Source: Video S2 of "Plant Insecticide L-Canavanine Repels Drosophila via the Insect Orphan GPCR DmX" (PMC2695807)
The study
The authors ask whether and how adult Drosophila melanogaster detect L-canavanine, a toxic nonprotein amino acid found in the seeds of many legumes. They use feeding-choice tests, drugs, genetics and a leg-touch assay. In that assay only the leg tarsi, which carry taste sensilla, are touched with a solution for 5 s and the proboscis is watched; an attractive sugar on the tarsi often makes a fly extend it.

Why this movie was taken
It illustrates the leg-touch assay with two added compounds side by side. Both panels show wild-type adults (Canton S, starved about 20 h on wet cotton before testing). Left panel ("Sucrose Caffeine"): 100 mM sucrose + 50 mM caffeine. Right panel ("Sucrose Canavanine"): 100 mM sucrose + 40 mM L-canavanine. Greyscale, no fluorescent marker; the coloured text is only labels. The paper does not identify the bright white object at the left of each panel. No clock or scale bar; frame interval not stated.

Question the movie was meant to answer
What does the proboscis do, and when, as the legs touch each mixture, and do the two panels differ?

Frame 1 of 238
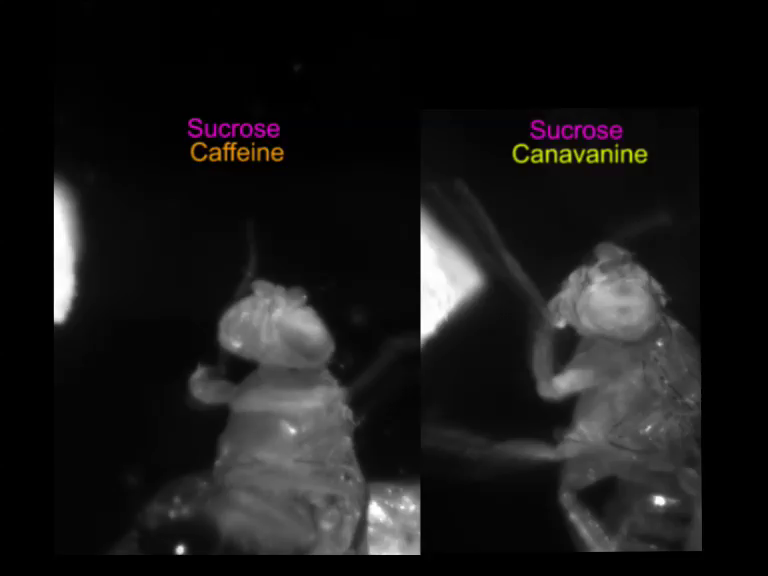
The system is a taste-to-feeding reflex in two hungry flies. Hair-like sensilla on the leg tarsi house gustatory neurons whose dendrites lie behind a pore at the bristle tip. From other work, sugar-sensing neurons respond to sucrose and bitter-sensing neurons to compounds such as caffeine; their axons carry the signals to the ventral nerve cord and brain. There, sweet input promotes and bitter input suppresses the circuit that drives the proboscis motor neurons, and hunger amplifies the sweet pathway (PMC9292995), so a fly can judge food before its mouthparts touch it.

Both mixtures contain the same sucrose, so the test is whether caffeine or L-canavanine at the legs can override its attraction. There is no sucrose-only panel here; in other work with this assay, 100 mM sucrose on the tarsi makes flies extend and hold the proboscis out for several seconds (PMC3646046).

At this moment neither fly has an extended proboscis projecting from its head, although the blurred legs of the canavanine fly show that it is moving. The caffeine fly holds a foreleg folded beside its head, well clear of the bright object, which is probably the carrier of the solution. The canavanine fly's foreleg reaches forward close to that object, but contact cannot be confirmed. The retracted proboscis is therefore best read as a baseline, not yet as a rejection of either mixture.

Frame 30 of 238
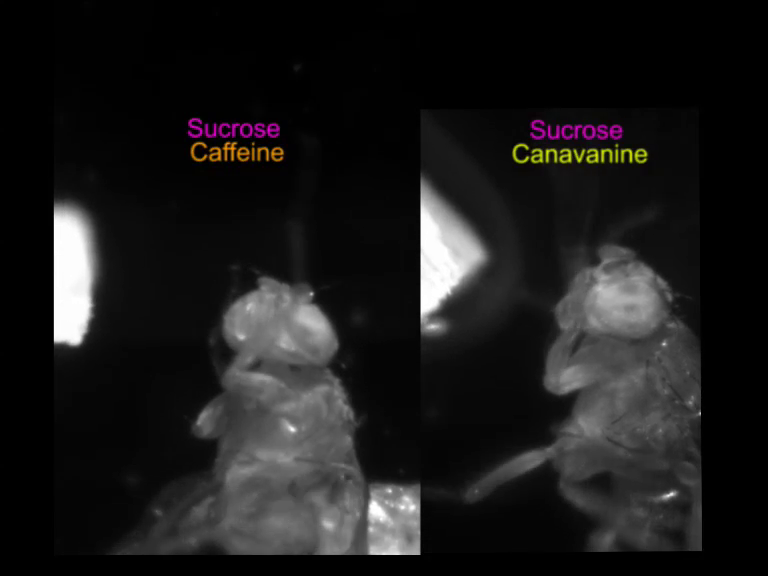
Both flies are moving their legs, but neither is extending its proboscis, so the feeding reflex has not been visibly triggered. The caffeine fly repeatedly sweeps its legs and ends with a foreleg folded against the underside of its head, while the canavanine fly draws in the foreleg that had reached forward, then lifts it upright in front of its face, and swings a middle leg. These movements come and go before any clear contact in the caffeine fly, so they probably reflect struggling, searching or grooming by a restrained fly, driven by leg motor circuits separate from the proboscis motor neurons.

The bright object moves closer to the caffeine fly but is still clear of it. In the canavanine panel, a faint rounded rim now surrounds the object's tip, probably a liquid drop. A dim strand lies between rim and head, possibly a tarsus, but taste contact is not certain. The retracted proboscis therefore cannot yet be called bitter suppression in either fly.

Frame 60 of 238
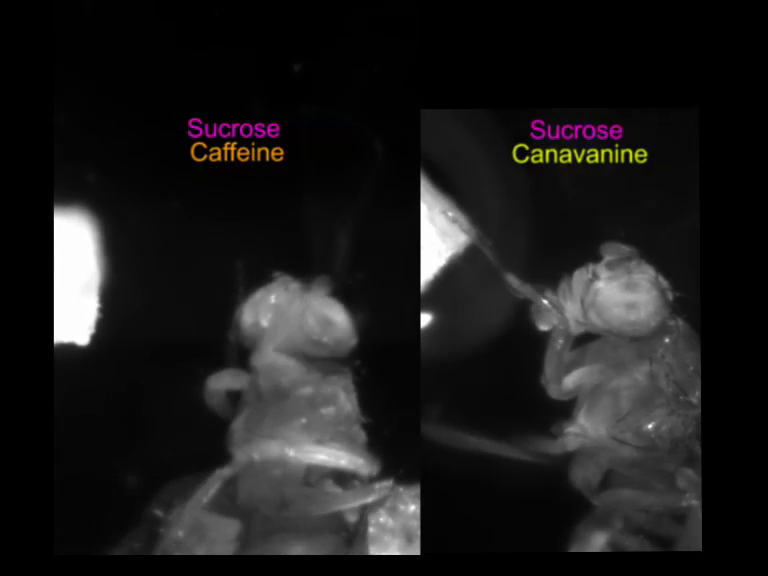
The canavanine fly now appears to be starting the feeding reflex. Its foreleg swings up and forward, and after several frames beside the bright object its tarsus comes to lie against the tip and then across it. Within roughly 5 to 10 frames of that contact, a pleated structure ending in a rounded lobe pushes out below the eye, best read as the proboscis beginning to extend with the labellum at its tip. It was only a small bulge under the head when the leg first arrived.

This order fits tarsal sweet neurons responding to sucrose and driving the proboscis motor neurons. If the tarsus is wetted, as seems likely, canavanine has not blocked the start of extension, though it could still act later. If the foreleg had already been wetted by the drop as it swung in, the true delay would be a little longer.

The caffeine fly keeps cycling its legs, lifting a foreleg and then bending it again, and shows no extended proboscis. Its legs remain visibly clear of the object, so the two flies are not yet at the same stage and its retracted mouthparts do not yet show caffeine suppression.

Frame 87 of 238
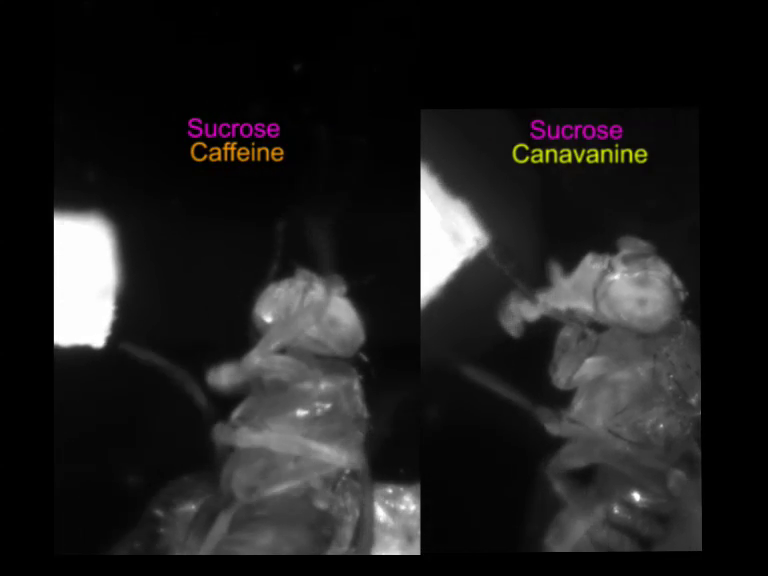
The canavanine fly completes what it had begun, carrying proboscis extension through to a full reach. The mouthparts hold as a partly unfolded bulge for about 10 frames, then unfold steadily over the next 15 or so: the rostrum swings out from under the eye, and the labellum is carried well forward, toward the object. A thin strand, probably the foreleg tarsus, still runs to the object's tip, and a second leg briefly reaches its edge.

From other work, separate motor neurons drive muscles that move the rostrum, haustellum and labellum, so such a staged reach suggests sustained feeding drive rather than a twitch. With contact apparently maintained, 40 mM canavanine has not stopped sucrose from driving extension so far.

The caffeine fly keeps moving its legs, with its proboscis retracted. One leg now stretches almost to the object's lower corner, but contact is unclear, so caffeine suppression remains untested here.

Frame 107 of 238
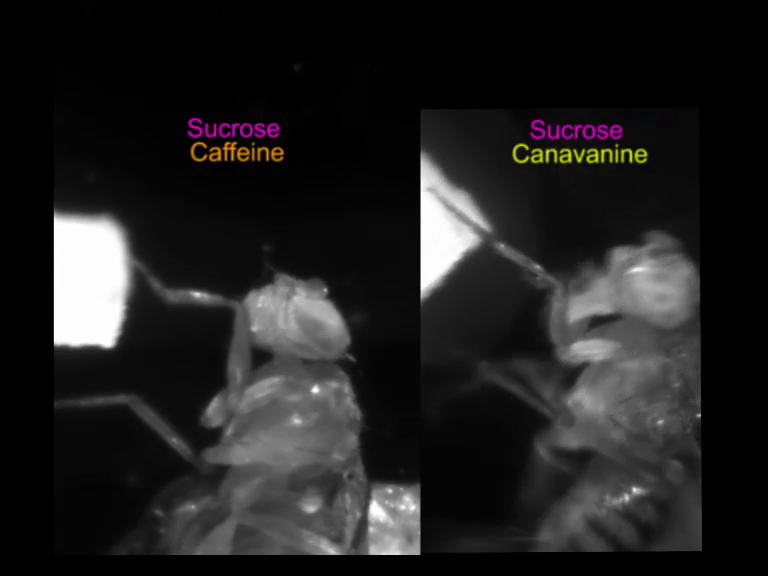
The caffeine fly has now probably begun its own taste test, and so far it has not extended its proboscis. A foreleg swings forward, its tarsus reaches the object's edge and stays there for a little over 10 frames, its position steadier than in the earlier leg cycling, while the proboscis remains tucked under the head. The canavanine fly began extending within roughly 5 to 10 frames of its touch, so this wait is already slightly longer, consistent with bitter neurons countering the sucrose drive. Incomplete wetting or a slower response remains possible.

The canavanine fly first straightens its proboscis to its longest reach, then swings it downward. Tarsal contact seems to lapse for a few frames, as the thin strand stops short of the object, until the nearer foreleg rises and lays its tarsus clearly across it. The proboscis stays almost fully out for several more frames, but the fly then begins drawing its head back, and the labellum passes out of sight behind that leg. The head movement explains much of the apparent shortening, so this is not clear rejection: extension has persisted well beyond its onset despite canavanine.

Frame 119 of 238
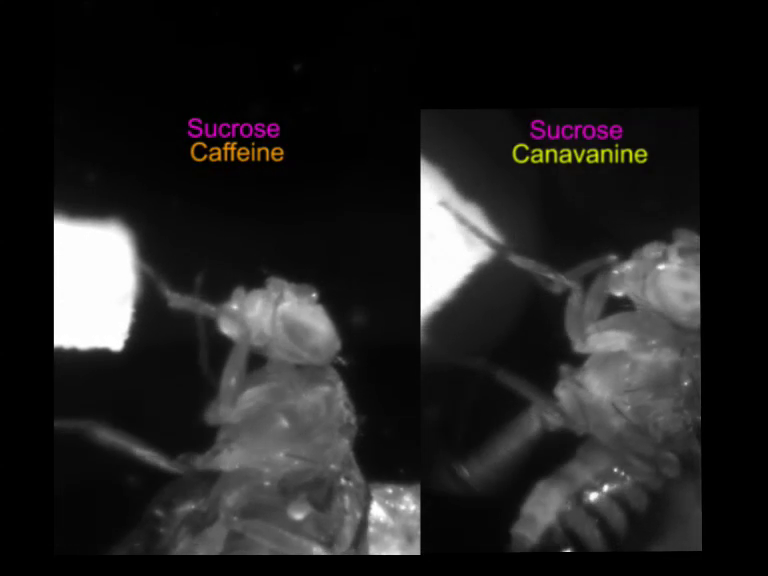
The canavanine fly is withdrawing its proboscis while still tasting. Its near foreleg tarsus stays across the object, yet the extended mouthparts shorten: the haustellum folds, bringing the rounded labellum back beside the rostrum, and the whole structure then draws in toward the head. The head also pulls back from the object by roughly half an eye's length while the thorax barely moves, so the fly may be retreating with its head as well as folding its mouthparts. Loss of leg contact does not explain the withdrawal. Canavanine may be activating bitter neurons whose output gradually overcomes sucrose drive, cutting short a reach it did not prevent. Sweet-neuron adaptation or a normal end to an unrewarded reach remains possible without a sucrose-only fly in this movie. The other foreleg lies near the mouthparts, but does not clearly push them back.

The caffeine fly keeps its foreleg at the object's edge, and late in this interval a lobed swelling appears at the front of its head. This is probably the proboscis starting to extend, though the leg joint overlaps it. If so, onset came about 20 frames after contact, slower than in the canavanine fly: caffeine may have delayed extension, but it has not blocked it.

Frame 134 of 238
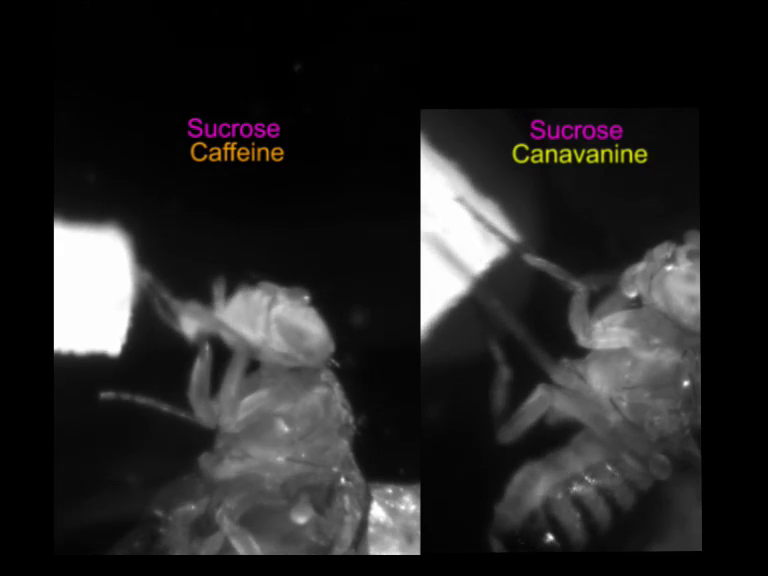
The caffeine fly has now carried the feeding reflex through to a clear extension, so 50 mM caffeine has not blocked it. The swelling at the front of its head lengthens forward over about 8 frames, and the rostrum swings out of the face with a pale lobe, probably the labellum, at its far end. A small knob that stands up above the rostrum is probably a maxillary palp, carried out with it. Meanwhile the second foreleg swings up beside the lobe and brings its tarsus to the object's edge as well, first overlapping the other leg and then showing as a separate strand. Its knee then drops away while the lobe stays out, so the lobe is not just a leg joint. Sucrose drive is probably still outweighing bitter inhibition here, with both fore tarsi apparently at the object.

The canavanine fly keeps its proboscis drawn in although its foreleg tarsus remains across the object, and a middle leg swings up over it too. Sustained retraction during contact fits lasting inhibition, but adaptation remains possible. The caffeine fly is earlier in its response, so whether it too will retract is open.

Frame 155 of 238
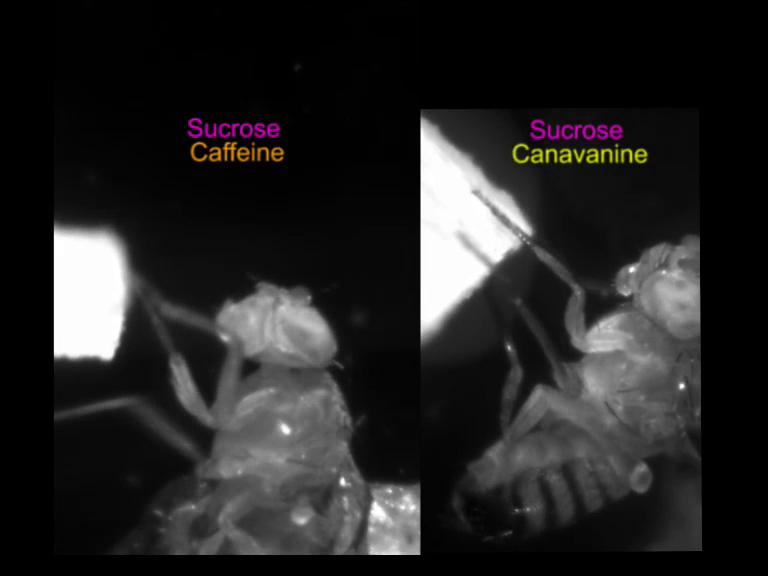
The caffeine fly now reverses its feeding reflex, withdrawing its proboscis while still apparently tasting. Its labellum first tips down and back as the haustellum folds, then the rostrum draws in, leaving the mouthparts against the face after about 15 frames. Both fore tarsi stay at the object's edge, so lost contact is an unlikely cause.

This answers the question left open: both flies extend, then retract during contact. Bitter inhibition may build up against sucrose drive, through slower bitter-neuron firing or slower central suppression. In each fly the fold also follows within roughly 10 frames of another foreleg being laid on the object, so extra bitter input may help tip the balance, though this is a guess from two cases. Sweet-neuron adaptation, or the end of a reach that found no food, would look similar. The caffeine fly's extension lasted about 35 to 40 frames against about 60 in the canavanine fly, but one fly each cannot rank the compounds.

The canavanine fly keeps its proboscis in with its foreleg tarsus still across the object. Its abdomen and other legs shift, so the retraction is not general immobility.

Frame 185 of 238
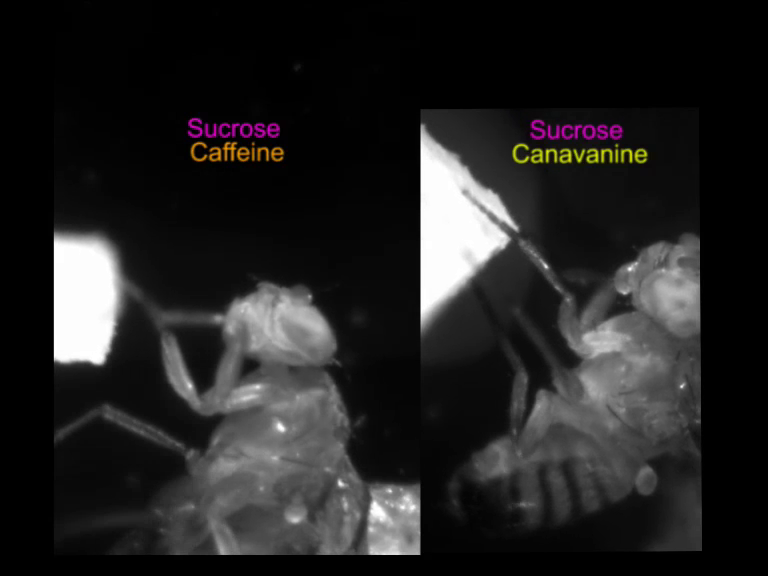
Both flies now hold the feeding reflex off while they apparently go on tasting. Neither proboscis re-extends over these 30 frames: the caffeine fly's face becomes slightly flatter as the last of its mouthparts tuck in, and the canavanine fly's stay against the head, as they have since their withdrawal. Each fly keeps a foreleg tarsus on the object even as it shifts slightly away, so the legs are not pulling back from the mixture; what changed is the command to the mouthparts.

A lasting block during contact fits bitter neurons continuing to suppress proboscis motor output against sucrose, but sweet-neuron adaptation would also prevent a second reach.

Motor activity elsewhere continues. The caffeine fly sweeps a middle leg, and the canavanine fly draws its other foreleg up beneath its head while its middle leg loses most of its overlap with the object. General fatigue or immobility is therefore unlikely, and the two mixtures now give the same outcome.

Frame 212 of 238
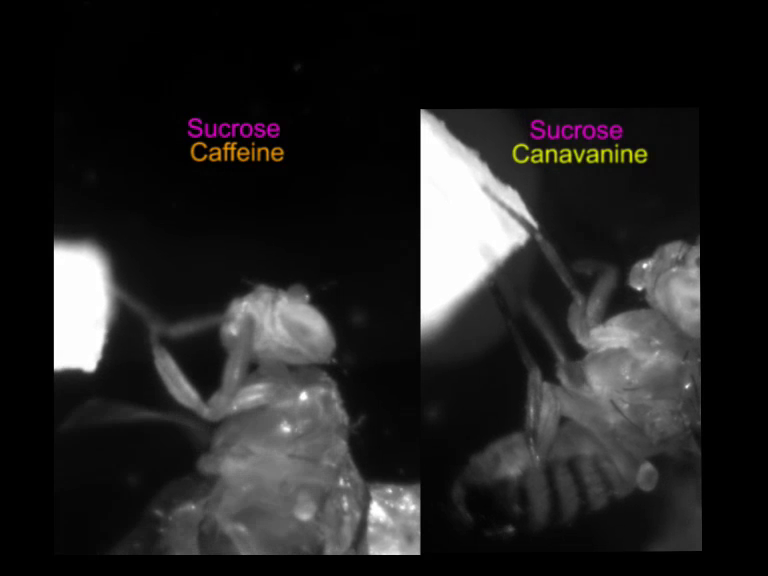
Both flies keep the feeding reflex switched off despite continued apparent leg contact. Neither proboscis extends again, and each fly has now stayed retracted longer than it was extended: roughly 90 frames in the canavanine fly and nearly 60 in the caffeine fly. The canavanine fly moves its other foreleg away from its face, leaving the mouthparts easier to see and showing no hidden extension. A slight change low on the caffeine fly's face lies where a leg joint overlaps it and is too small to count as a new reach.

The caffeine fly's foreleg follows the object's edge as the object shifts slightly away, while the canavanine fly's tarsus stays laid across its object. The caffeine fly also swings a middle leg forward, so leg motor circuits remain active. This selective silence fits sustained bitter inhibition of proboscis motor output, though sweet-neuron adaptation still cannot be excluded. The two mixtures continue to give the same outcome.

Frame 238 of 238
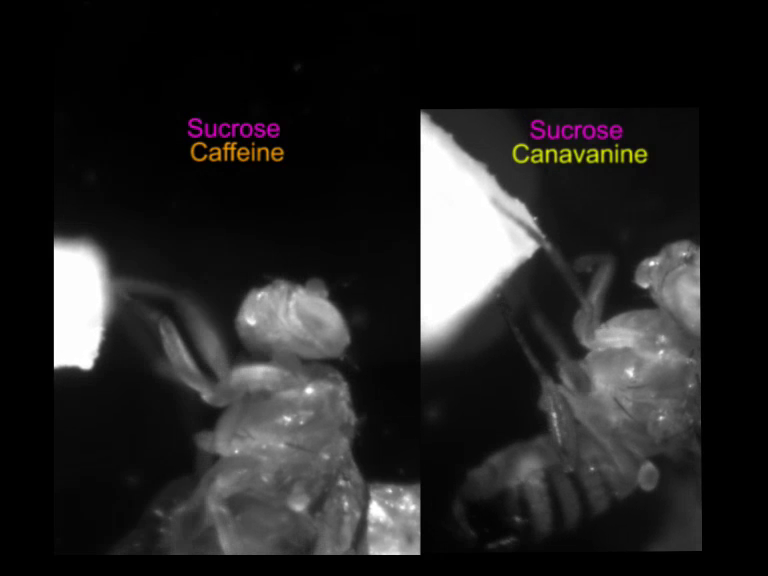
Both flies end the movie with the feeding reflex still off, and the caffeine fly now shows this most clearly. In a sudden burst it pulls away the foreleg whose joint had covered its face, the same leg that first reached the object, swings it up past the head and brings it forward to the object again, while its body shifts and the second foreleg still points to the object's edge. The uncovered face is rounded, with no extended proboscis, so the leg joint was not hiding a second reach. If the returning tarsus touches the mixture, this renewed contact after a break of about 10 frames has not re-triggered extension by the last frame, though only a few frames remain to judge it.

The canavanine fly keeps its foreleg tarsus across the object and its proboscis in, though its middle leg no longer overlaps the object.

Both flies therefore extended once, then retracted and stayed retracted during apparent contact. This fits canavanine acting like caffeine, with bitter inhibition overtaking an initial sucrose drive. Without a sucrose-only fly here, adaptation remains possible, and the movie cannot identify the neurons or receptor involved.

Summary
Gustatory neurons in the leg tarsi let a fly judge food before eating. From other work, sweet neurons promote and bitter neurons suppress the motor output that extends the proboscis. Both flies begin with the proboscis in (frames 1–30), moving their legs.

The canavanine fly's tarsus comes to lie on the carrier at about frames 49–50, and extension begins within about 5–10 frames. The rostrum and labellum reach far forward by frames 87–96. Between about frames 107 and 119 the haustellum folds and the proboscis withdraws, with a tarsus still across the carrier; the head also pulls back.

The caffeine fly makes probable contact at about frames 94–96, begins extending about 20 frames later and is clearly extended by 127–134. It has retracted by about 155, also during apparent contact.

Neither fly clearly re-extends through frame 238, although leg movements continue. Sucrose drive probably starts each reach and bitter inhibition probably then overtakes it. That mechanism is inferred; the movie shows only behaviour.

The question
Partly answered. In both flies the proboscis extends after apparent leg contact, then retracts before contact ends and stays in. Frames 60, 87 and 119 show this for canavanine, frames 119, 134 and 155 for caffeine, and frames 185–238 show lasting retraction in both. The panels therefore share the same sequence. They differ in starting time, mostly because contact began later with caffeine, in a slower onset with caffeine, and in a longer extension with canavanine (about 60 against 35–40 frames). One fly per mixture cannot make these differences meaningful.

Canavanine thus behaves like a known bitter compound here. This movie has no sucrose-only fly, but the paper's companion movie does: with a tarsus on sucrose alone, that fly keeps its proboscis at least partly out for all 238 frames, lengthening it again and again and never tucking it away. This makes simple adaptation to sucrose a less likely cause of the lasting retraction, although it is one fly, contact was already under way, and the canavanine clip there is the same one. In later work, canavanine caused premature retraction that depended on Gαo in bitter-sensing neurons, whereas caffeine was described as usually blocking extension (PMC3646046); the caffeine fly here extended first. Wetting is not directly visible, and durations in seconds are unknown.

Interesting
1. Extension precedes retraction in both flies, so inhibition may build more slowly than sucrose drive. A slower receptor pathway has been suggested for canavanine (PMC3646046), but caffeine shows the same order here, so slow inhibition need not be specific to canavanine. The order is clear, the cause uncertain. Timed tests with sucrose alone and graded canavanine and caffeine, plus tip recordings from tarsal sensilla, would separate these.

2. Both flies keep a tarsus on the carrier after retracting, so the command may be aimed at the mouthparts rather than a general escape. The leg-mouth dissociation is fairly clear, but the canavanine fly also draws its head back by about half an eye's length while its proboscis folds, so part of the response may be wider. Restraint may limit leg withdrawal, and the carrier may serve as a foothold. Leg and head tracking with water, sucrose and each mixture would test this.

3. In each fly the proboscis folds within about 10 frames of another foreleg being laid on the carrier (about frames 98–101 with canavanine, about 127 with caffeine), and later leg contacts bring no new extension (the canavanine fly's middle leg near frame 134, the caffeine fly's first foreleg perhaps returning at 238). Input may therefore be summed across legs, and suppression may be central and shared between them. Confidence is low because wetting is uncertain and there are only two cases. Touching one foreleg with the mixture and the other with sucrose alone, while imaging taste-neuron terminals and proboscis motor neurons, would test it.

